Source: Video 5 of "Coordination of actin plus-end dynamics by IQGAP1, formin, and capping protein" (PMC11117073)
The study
The authors mix purified proteins on coated coverslips and film single actin filaments and single labelled molecules by multicolour TIRF microscopy, to study how IQGAP1, the formin mDia1 and capping protein act at plus ends.

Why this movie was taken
It puts labelled formin on polymerizing actin with or without labelled IQGAP1. There are no cells. Three columns: left, profilin-1 (PFN1) + formin; middle, the same + IQGAP1; right, the same + BAD, full-length IQGAP1 with two cysteines (C756, C781) changed to alanine. Rows: merge, actin (gray, 1 µM, 10% Alexa 647), formin mDia1(ΔDAD) (pink, 549-SNAP, 1 nM; a construct that keeps the IQGAP1-binding site), and IQGAP1 or BAD (green, 488-SNAP, 1 nM; middle and right only). PFN1 (5 µM) is unlabelled. Authors' arrows: gray, free plus end; pink, formin; green, IQGAP1; white, both together. Frames are 5 s apart; each column has its own clock (left 480-555 s, middle 120-195 s, right 45-120 s). Scale bar 2 µm.

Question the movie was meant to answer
How do formin molecules behave at filament plus ends without IQGAP1, with IQGAP1, and with the mutant?

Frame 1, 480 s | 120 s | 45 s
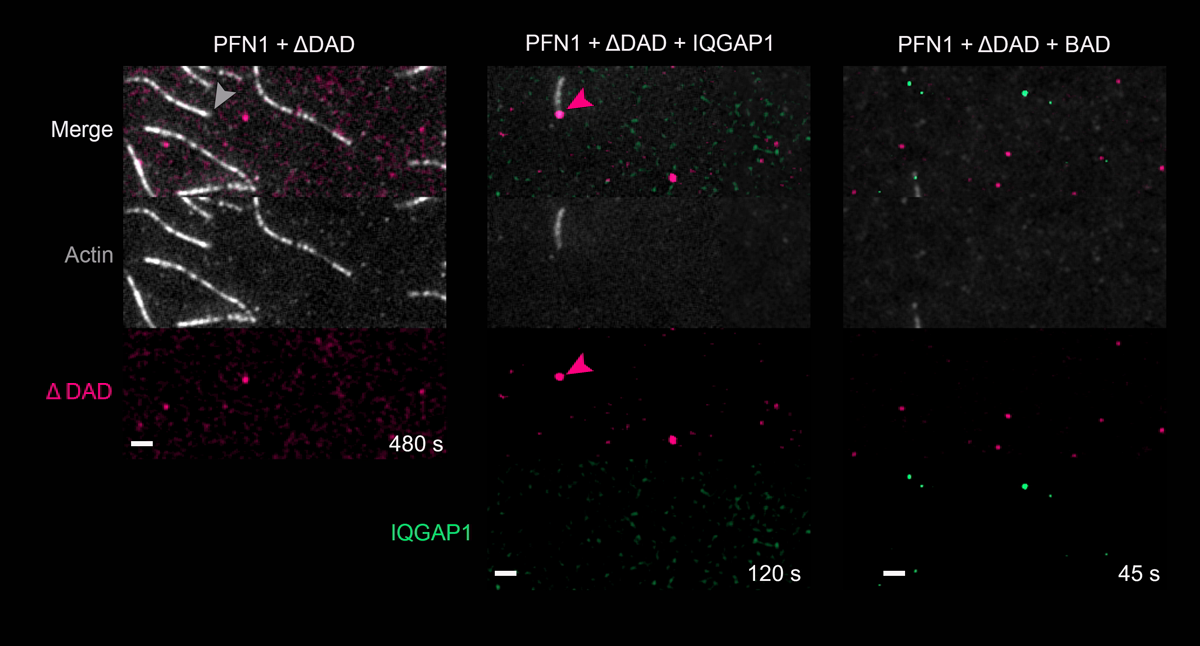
Actin filaments here grow from purified monomers, mostly at their plus ends, because profilin-1 binds most of the monomers and blocks both spontaneous nucleation and minus-end addition. From other work, a formin dimer wraps its FH2 domains around the plus end and stays on as subunits add, while its flexible FH1 arms feed in profilin-actin and speed growth. mDia1(ΔDAD) lacks the tail that would hold it autoinhibited, so it should be active. IQGAP1 binds formin and, in other studies, also acts at plus ends and slows their growth. The experiment asks whether it changes how formin arrives at, stays on or leaves the end, and whether the two cysteines matter.

Without IQGAP1, long filaments have already formed by 480 s; the marked plus end carries no formin, and the nearest bright formin lies beyond the tip, off the actin. With IQGAP1, formin already sits on the plus end of a short filament, with no clear IQGAP1 signal there; IQGAP1 is scattered over the coverslip. With BAD, a short filament is just in view with a BAD spot close to its tip, but most formin and BAD molecules lie apart from actin. The columns started at different times, so filament lengths cannot be compared as growth rates.

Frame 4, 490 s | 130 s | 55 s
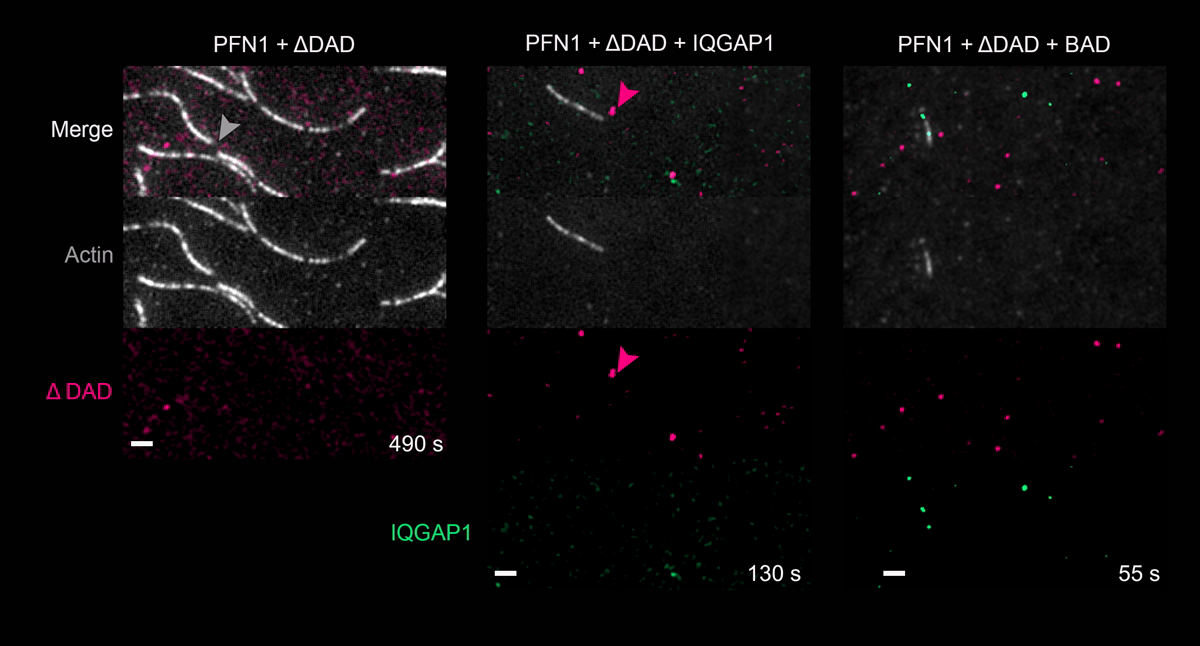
With IQGAP1, the formin stays on the growing plus end. It follows the tip for 10 s as the filament swings, while visible actin lengthens from roughly 4 to 6 µm. By 125 to 130 s the filament's bright speckles hold a fixed distance from the opposite end, so the new actin is going in at the formin's end, as processive elongation predicts. By 130 s the formin lies slightly beyond visible actin, perhaps because the tip is dim or moved between channel exposures. No clear IQGAP1 signal travels with it, so this formin does not appear to need continuous IQGAP1 contact, though unlabelled molecules cannot be excluded. IQGAP1 does appear beside a stationary formin away from actin, possibly by chance.

Without IQGAP1, the marked plus end remains free and gains no measurable length beyond its own speckles in these 10 s; its movement is swinging and sliding. The nearby formin disappears by 490 s without having joined it, consistent with surface detachment or bleaching.

With BAD, two spots overlap the short filament at 55 s after none was evident there at 50 s, so BAD may just have bound its side; a new formin lies beside the filament, not clearly on its end.

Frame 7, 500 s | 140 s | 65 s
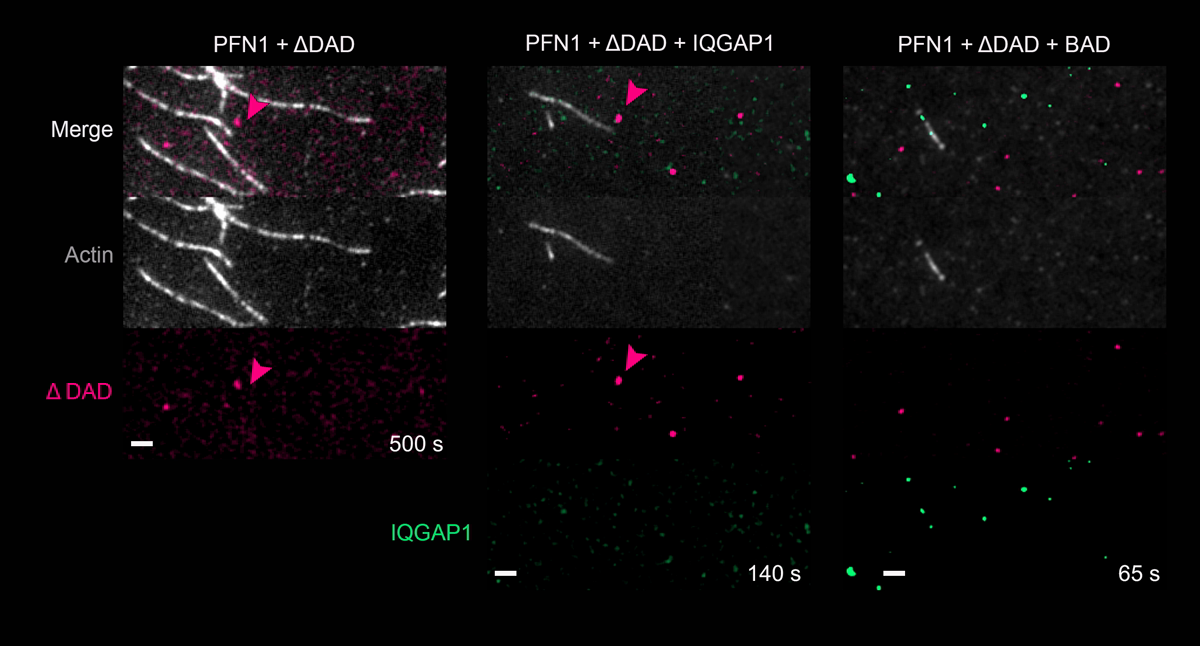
Without IQGAP1, a formin has now reached the marked plus end, apparently from solution: the end was free at 490 s, and by 495 s one bright formin lies just ahead of the tip and stays near it as the filament bends by 500 s. With formin there, the end grows about 1 µm past the filament's own speckles in 5 s, after almost no growth while bare, which is what a profilin-fed formin should do. The gap to visible actin, also present with IQGAP1, could be newly grown dim actin, since a profilin-fed yeast formin uses labelled monomers poorly in other work [PMC11773026], or movement between exposures.

With IQGAP1, the formin stays near the plus end for another 10 s, still without clear IQGAP1. Visible actin lengthens from about 6 to 9 µm while the formin advances only about 1 µm. The speckles keep their distance from the opposite end, so that end did not grow; the whole filament slid backward as it lengthened at the formin's end. A short second filament, about 2 µm long, appears alongside the older half.

With BAD, the two spots on the filament remain in place; they may be side-bound or on the glass. The neighbouring formin disappears by 65 s without tracking the tip.

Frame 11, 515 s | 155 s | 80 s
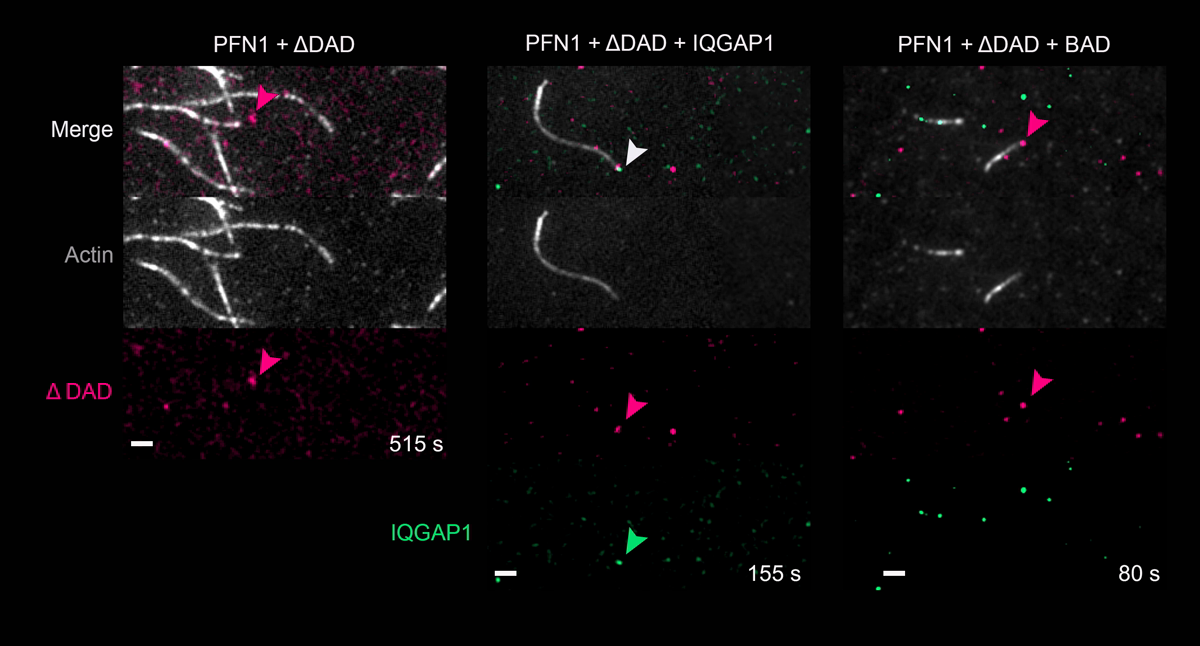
With IQGAP1, a new event occurs: an IQGAP1 molecule joins the formin already at the plus end. The tip shows formin alone through 150 s and both at 155 s, so they did not arrive together. IQGAP1 could be binding formin or the end itself; chance overlap cannot be ruled out from one frame. Before this the filament kept growing, from about 9 to 13 µm visible length. Its older end also becomes about 1.6 times brighter over roughly 3 µm between 140 and 150 s, most likely because the short second filament has come to lie along it. IQGAP1 cross-links filaments in other work, but none is clearly seen joining these two.

Without IQGAP1, the formin stays near the swinging tip. The end has grown close to 4 µm past the filament's speckles since 495 s, about 2 µm per 10 s, and this new actin is about a third dimmer than the older actin behind it. The gap to formin closes at 510 s and reopens, favouring movement between exposures or tip lift over dim new actin alone.

With BAD, a second filament appears at 70 s. Its end then overlaps only a formin that has been fixed at that spot since 45 s; a separate formin is on the tip by 75 s and rides it as the filament grows from roughly 3 to 4.5 µm by 80 s, without BAD. Whether this formin nucleated the filament or landed on it is unclear. On the older filament, one BAD spot swings with the actin, suggesting side binding rather than attachment to glass.

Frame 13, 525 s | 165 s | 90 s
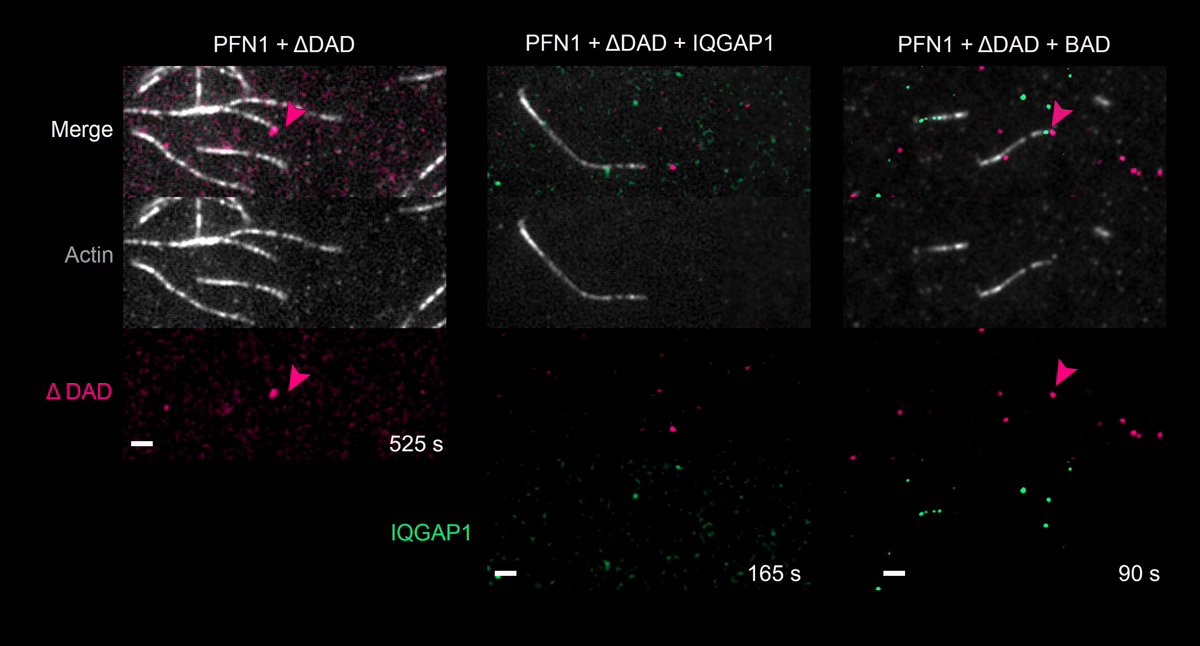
With IQGAP1, the plus end has now lost both formin and IQGAP1. The pair moves 2.5 to 3 µm with the tip between 155 and 160 s, making chance overlap less likely, and both are gone by 165 s. At 160 s the formin lies about 0.7 µm ahead of IQGAP1, which may be movement between exposures or the pair already coming apart. The bright formin beyond the actin is the stationary one seen earlier. This formin held the end for at least 30 s without visible IQGAP1 (120 to 150 s), then left within 15 s of its arrival, suggesting that IQGAP1 helps displace it, probably by loosening FH2's grip. The tip remains visible, and simultaneous bleaching of two dyes is unlikely, but this is one event.

Without IQGAP1, formin remains on its swinging end, 30 s after first appearing there, with no lasting gap from actin, and the end is still growing about 2 µm per 10 s.

With BAD, formin still rides the second filament's tip as the filament grows from roughly 4.5 to 8 µm, all of it at the formin's end. At 90 s a BAD spot appears just behind the formin; it could be bound to the filament side or to glass. Several BAD spots now line the older filament, supporting side binding.

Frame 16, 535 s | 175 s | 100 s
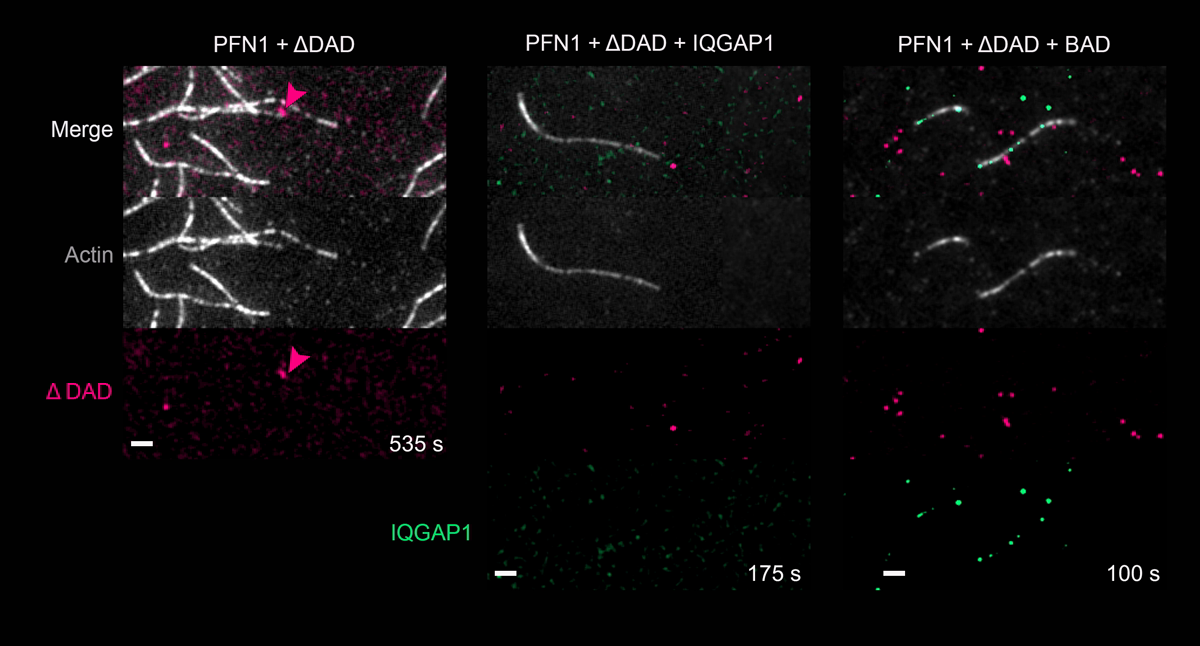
With BAD, the formin rides the second filament's growing end through 95 s but is not visible there at 100 s, while visible actin lengthens from about 8 to 10 µm. The BAD spot that sat behind it at 90 s falls behind as the tip advances and remains along the filament, so it probably bound the side rather than travelling with formin. This formin disappeared after at least 20 s on the end (75 to 95 s) with no BAD seen joining it. At 100 s a dim formin spot lies on the filament about 2 µm behind the tip. It may be unrelated, or the same molecule after leaving the end, since mDia1 displaced by capping protein can slide along the filament side in other work [PMC4660045]. Bleaching or a lifted end also remain possible.

With IQGAP1, the plus end stays bare after losing both proteins and its growth drops at once: about 0.6 µm in these 10 s, against more than 2 µm in the previous 10 s. Slow growth is what a truly bare end should show, so formin most likely left rather than bleached, and IQGAP1 did not leave the end durably blocked. The stationary formin close by does not join it, so proximity alone does not secure recapture.

Without IQGAP1, formin keeps its hold for 40 s since first appearing, even as its end swings against a neighbouring filament.

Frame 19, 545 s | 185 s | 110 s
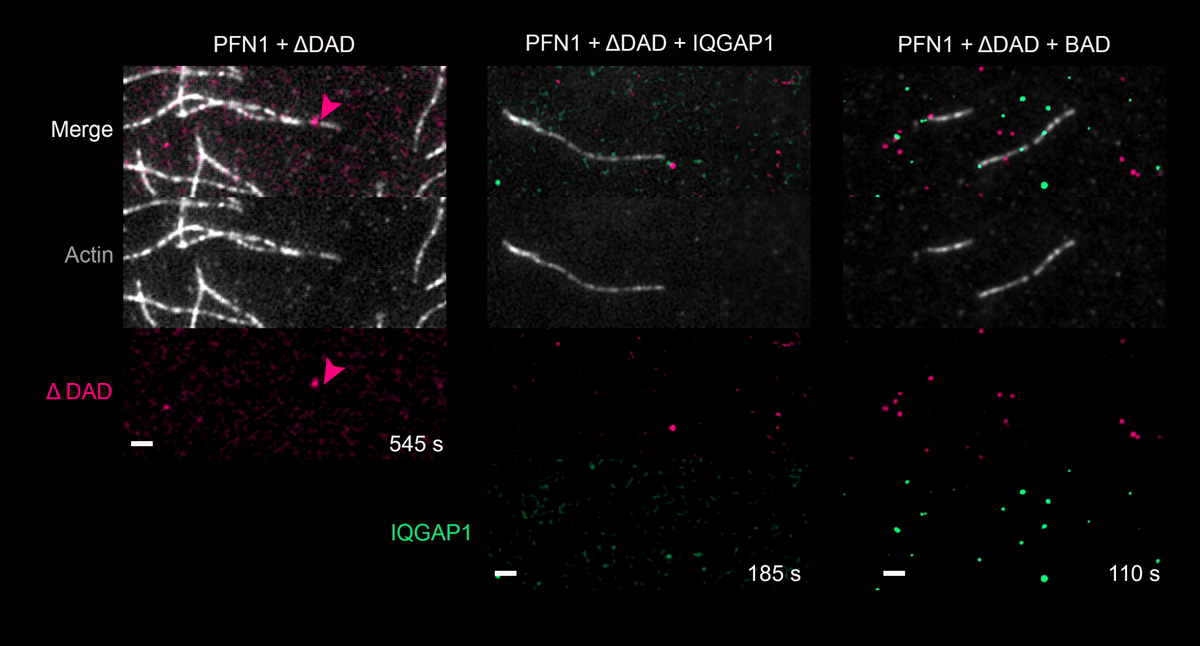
Without IQGAP1, the formin is still carrying its plus end forward, now 50 s after it first appeared there. It advances about 3 µm in 10 s, while the formin-free tip of the neighbouring filament moves much less. That contrast fits processive, profilin-fed elongation. Perhaps 1 µm of the advance is sliding, judging from the speckles farther back, but they are hard to match while the two filaments overlap; the neighbour's tip polarity is unknown, and 3 µm is fast for 1 µM actin.

With BAD, the second filament's end remains without visible formin and its visible length barely changes, gaining about 0.3 µm after 2 to 4 µm in each previous 10 s. In other work an end under the same actin and profilin conditions grows about 0.3 µm per 10 s unaided and about four times faster with an mDia1 fragment [PMC9249392]. A bleached formin should keep driving fast growth, so this slowdown favours dissociation. By 110 s a formin overlaps one end of the older filament, but one frame cannot establish capture.

With IQGAP1, the bare end gains about 0.5 µm, and the stationary formin beside it still does not clearly bind it.

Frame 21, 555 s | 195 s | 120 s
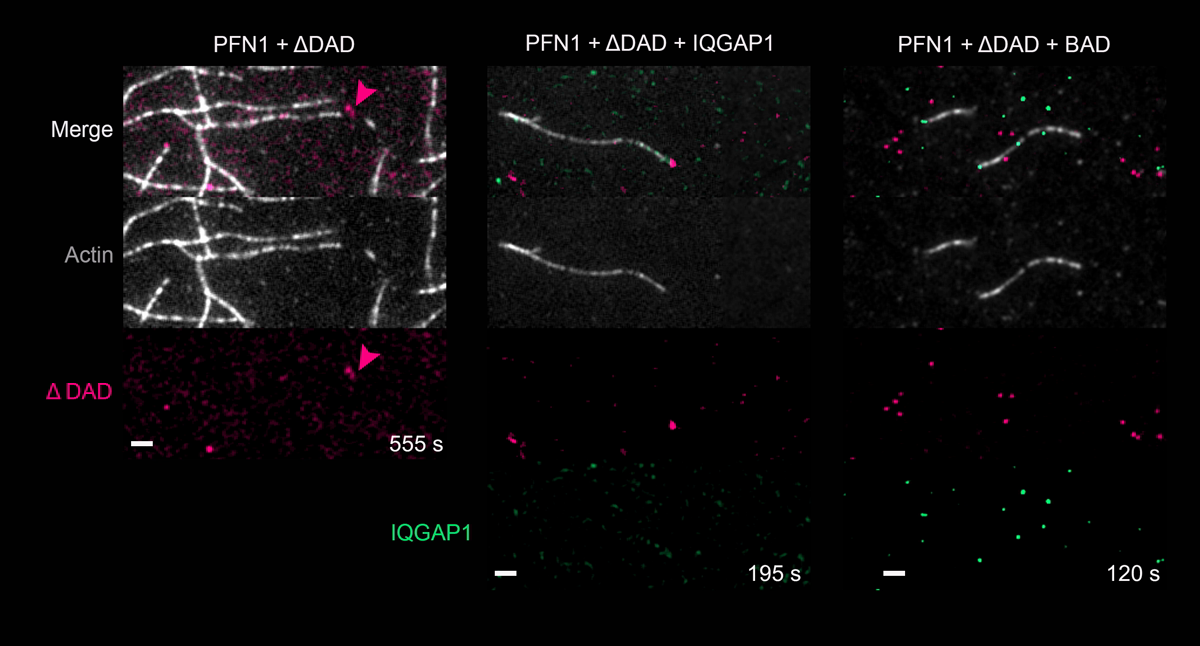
Without IQGAP1, the formin still appears to hold its end 60 s after first appearing there. It advances another 3 µm or so in 10 s and passes the neighbouring filament's tip, which barely moves. Speckles farther back slide only about 0.3 µm, so sliding explains little of this advance. By 555 s, however, the two filaments have separated and the one that probably carries the formin ends visibly nearly 2 µm short of it, so its last stretch may be lifted, dim, or moved between exposures.

With IQGAP1, the filament gains about 0.3 µm. Its end curves into the stationary formin by 195 s, with no clear IQGAP1 there; the formin itself has hardly moved, so this could be the start of recapture or mere contact. At the old end, a short actin filament now splays off the bright stretch, confirming that a second filament lies along it.

With BAD, the second filament bends but stays near 10.5 µm long, without formin on its former growing end. Sustained slow growth further favours formin dissociation. The formin beside this filament's trailing part has been fixed there since 45 s, before the filament appeared, so it is on the glass. The one overlapping the older filament at 110 s is absent by 115 s, so lasting capture looks unlikely.

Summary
Profilin-actin feeds growing plus ends, and a formin that lands there can ride the tip while subunits add, speeding growth. Without IQGAP1, the same filament shows both states: its bare end gains almost nothing from 480 to 490 s, then, after formin joins by 495 s, it grows about 2 µm per 10 s past its own speckles (495-525 s). Formin is still there when recording stops at 555 s. With IQGAP1, formin is already on the end at 120 s, and the filament lengthens by about 2.6 µm per 10 s, all at the formin's end. IQGAP1 joins it at 155 s, both move with the tip at 160 s, and both are gone at 165 s. The bare end then gains only about 0.4 µm per 10 s, slower but not durably blocked. With BAD, a formin rides a second filament from 75 to 95 s as it lengthens by about 3 µm per 10 s. By 100 s it is no longer visible and growth falls to about 0.2 µm per 10 s, favouring dissociation. BAD binds along filaments but is not seen joining this formin. The slow rates match unaided ends in other work under similar conditions, about 0.3 µm per 10 s; the fast ones exceed the roughly 1.2 µm reported with an mDia1 fragment [PMC9249392]. Lengths are approximate because filaments bend and leave the TIRF layer.

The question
The movie answers partly. Formin alone stays at least 60 s (495-555 s). With IQGAP1, formin stays at least 40 s (120-160 s), but is gone within 10 s of IQGAP1's first appearance (155-165 s), suggesting that IQGAP1 helps displace it. The immediate drop in growth shows that formin was lost rather than merely bleached. With BAD, no such joint complex is clear, yet formin disappears after at least 20 s (75-95 s). Formin can therefore probably leave without visible IQGAP1 activity, and the mutant column does not show longer retention. All three durations are minimum values: the first formin was still bound at the end, the second was already bound at the start, and the third's arrival fell between frames. In the authors' companion movie, a shorter formin, FH1-C, stays on its growing end after IQGAP1 comes next to it. That fits displacement needing IQGAP1-formin binding, but each case is one event, so many dwell times are needed to establish displacement or the cysteines' role.

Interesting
First, BAD spots line filaments, and some move with the actin (80-100 s). The mutations may spare side binding while weakening plus-end or formin interaction. Side binding is fairly secure, and in the authors' separate BAD movie without formin, BAD also sits on a filament's side while its end keeps growing. Selective loss remains a guess here. Counting side, end and formin binding for both proteins at matched concentrations would test it.

Second, without IQGAP1, actin added after formin arrives is about a third dimmer than the older actin in the same filament (510-520 s). Profilin-fed formin may select against labelled monomers, as for a yeast formin with actin labelled at cysteine 374 [PMC11773026]. The dye's site here is not stated, and tilt in the TIRF layer also dims actin, so confidence is moderate. The bright old end with IQGAP1 is not good evidence for this: it brightens at 145-150 s after a second filament comes alongside, and that filament splays off at 195 s. Labelling actin at another site, or varying profilin, would test this.

Third, a stationary formin beside the bare end does not clearly capture it for 25 s, then overlaps it at 195 s. Capture may need direct contact and a favourable orientation, or the glass-bound formin may be inactive. Confidence is low. Longer recording would help: true capture should tether the tip and, if formin is active, make the filament buckle as it grows.

